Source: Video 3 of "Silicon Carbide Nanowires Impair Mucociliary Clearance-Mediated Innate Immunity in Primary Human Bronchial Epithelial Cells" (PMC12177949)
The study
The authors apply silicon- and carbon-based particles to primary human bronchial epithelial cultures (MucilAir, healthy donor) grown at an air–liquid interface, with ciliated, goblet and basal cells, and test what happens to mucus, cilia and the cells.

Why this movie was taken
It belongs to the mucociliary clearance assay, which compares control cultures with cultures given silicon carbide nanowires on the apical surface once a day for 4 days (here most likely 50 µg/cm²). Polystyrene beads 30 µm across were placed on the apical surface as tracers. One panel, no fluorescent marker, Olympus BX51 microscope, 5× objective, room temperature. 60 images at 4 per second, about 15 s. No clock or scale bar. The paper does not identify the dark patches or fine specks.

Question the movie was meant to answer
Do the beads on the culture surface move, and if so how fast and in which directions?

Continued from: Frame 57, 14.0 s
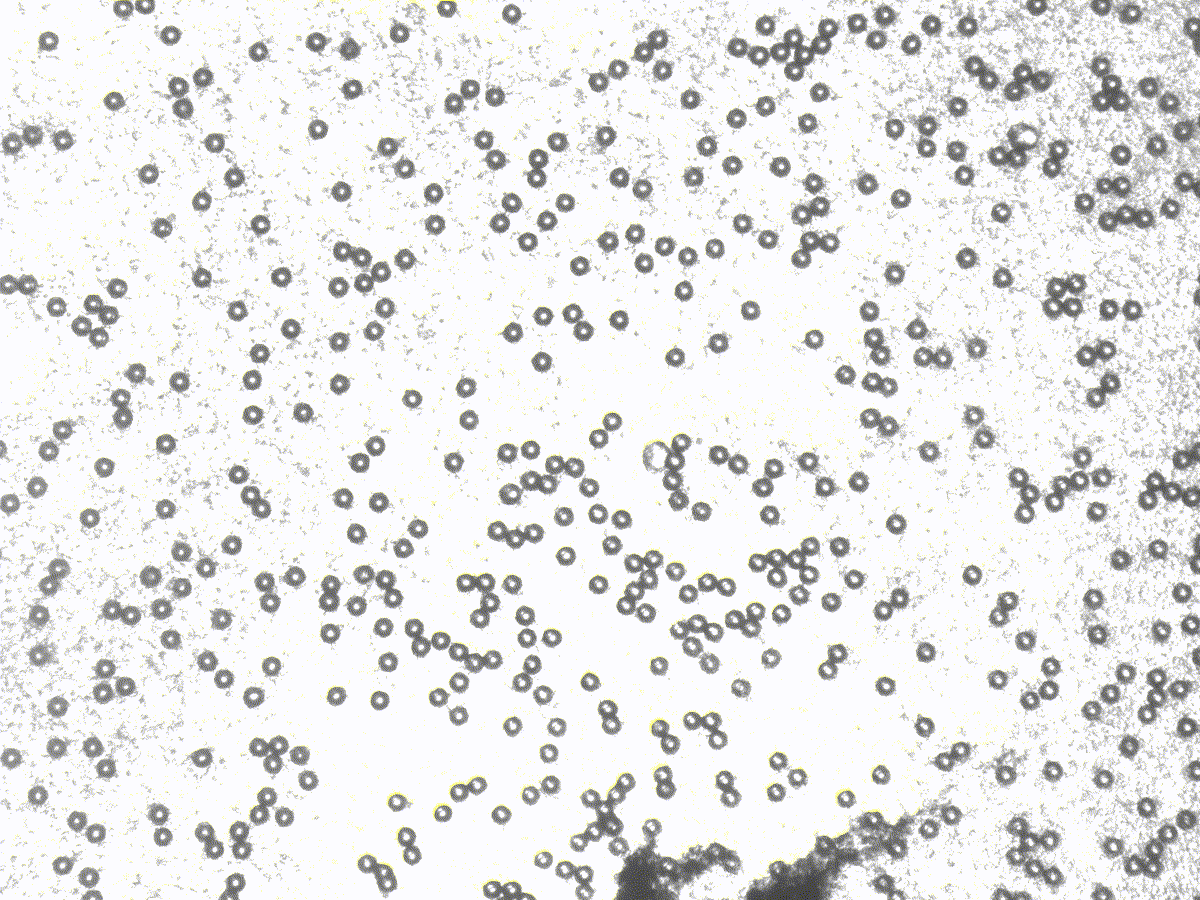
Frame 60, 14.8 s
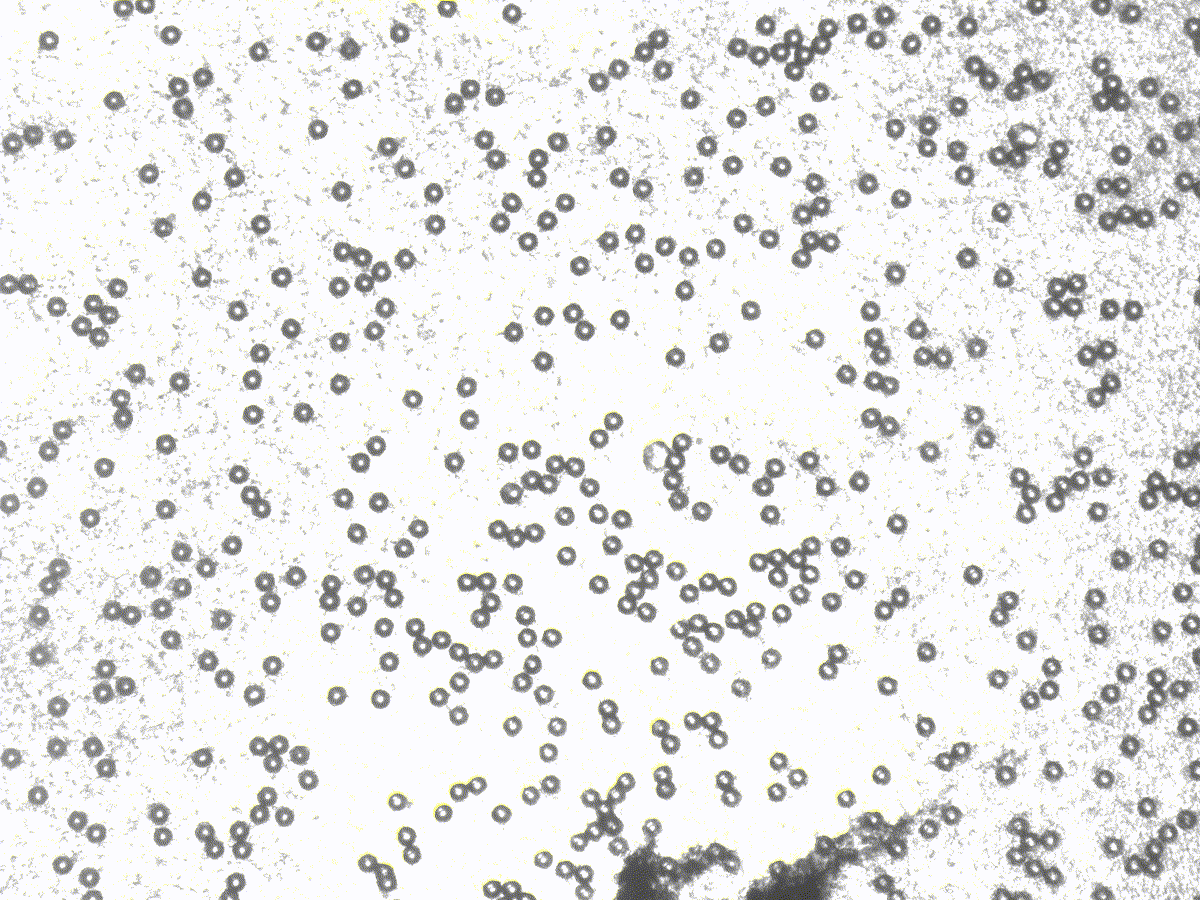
The epithelium ends the recording with its slow transport apparently unchanged. In these last 0.75 s, most central beads advance only about 0.6–1.5 µm toward the heavily specked margin; a few reach 3–4 µm. Beads on the mats, in the densest corner and along the opposite margin show no clear movement, and the chains and clusters keep their arrangement. This fits the earlier speeds, but is too short to test the local differences again.

Over the whole movie, the beads do move: about 0.8 µm/s for the typical bead and 1.3 µm/s in the middle, along a shared direction, with a few much faster and one curving across it. The fine specks never move, so the beads slide over or past them. The simplest reading is that surviving cilia share a rough axis but pass little of their push to the surface, probably through mucus drag, weak beating or both. Slow fluid flow could add to the common drift, and only matched controls can implicate the nanowires.

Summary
Clearance requires ciliated cells to beat along a shared axis and mucus to pass their strokes on to cargo. Here the cells gave a weak, uneven drive. From 0 to 14.8 s the typical bead crept 12 µm toward the heavily specked margin (0.8 µm/s); in the middle it crept 19 µm, mostly 13–28 µm (about 1.3 µm/s). One bead averaged 8 µm/s and the next fastest 4–5 µm/s. Beads on the dark mats moved 1–5 µm, and those in the densest corner and along the opposite margin about 8–10 µm.

Local contrasts persisted. A touching pair travelled 70–80 µm, while another pair alongside covered 25–33 µm. Trailing beads closed on slower ones, and the four-bead cluster turned and folded.

The common drift stayed steady, but the fast minority thinned: about a dozen beads gained more than 8 µm in each early 2 s step, three by the end. Surviving but poorly coupled cilia are the likeliest drive, though slow fluid flow may contribute.

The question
Yes, beads move, slowly and unevenly. Comparing 0.0 with 14.8 s shows it best; 4.0, 8.0 and 12.0 s show that the motion continues. Typical net speed is about 0.8 µm/s over the whole field and 1.3 µm/s in the middle, scaled from bead size because there is no scale bar. The fastest bead averaged about 8 µm/s, peaking near 12 µm/s. The main direction is toward the specked margin, with a turn of roughly 45° beside the mats and some beads nearly fixed.

The movie clearly answers whether beads move, and gives approximate speeds and directions. Its two companion movies show far faster transport: in the first, probably the control, beads stream nearly in parallel at about 50 µm/s; in the second, they run at about 20 µm/s with slower, winding paths in places. If all three were filmed at room temperature, as the assay states, temperature alone cannot explain the loss. That fits impairment by nanowires, but each is one unlabelled field, so the dose and cause need confirmed labels and replicates.

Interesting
1. *The drift bends near the mats.* The fast bead is not alone: most slower neighbours on the same side of the mats also move at an angle to the main axis. Cilia may beat along curved local axes, or flow may divert around an obstacle. The bend is fairly certain, the cause is not. Test: map bead tracks against high-speed beat direction, before and after removing the mats.

2. *Individual beads stall.* One at the edge of the specked zone gains about 20 µm by 4 s, then 12 µm by 8 s, then almost nothing, while a neighbour keeps moving. Several others, including the early leader and a touching pair, slow at least twofold, some as they near other beads. Mucus tethering, crowding or a non-ciliated patch could do this. I am confident of the slowing, not of its cause. Test: mucus staining, local microrheology, then cilia staining beneath.

3. *The specks do not travel.* They stay fixed while beads move among them, so they are not cargo in the moving mucus. Similar fixed specks appear in the fast companion movie, mostly where its field is dim, so they may be cell or membrane texture and need not be nanowires. Speck density predicts bead speed only weakly. I am confident that they are fixed, less so of what they are. Test: even illumination, then Raman identification and focusing through the culture.

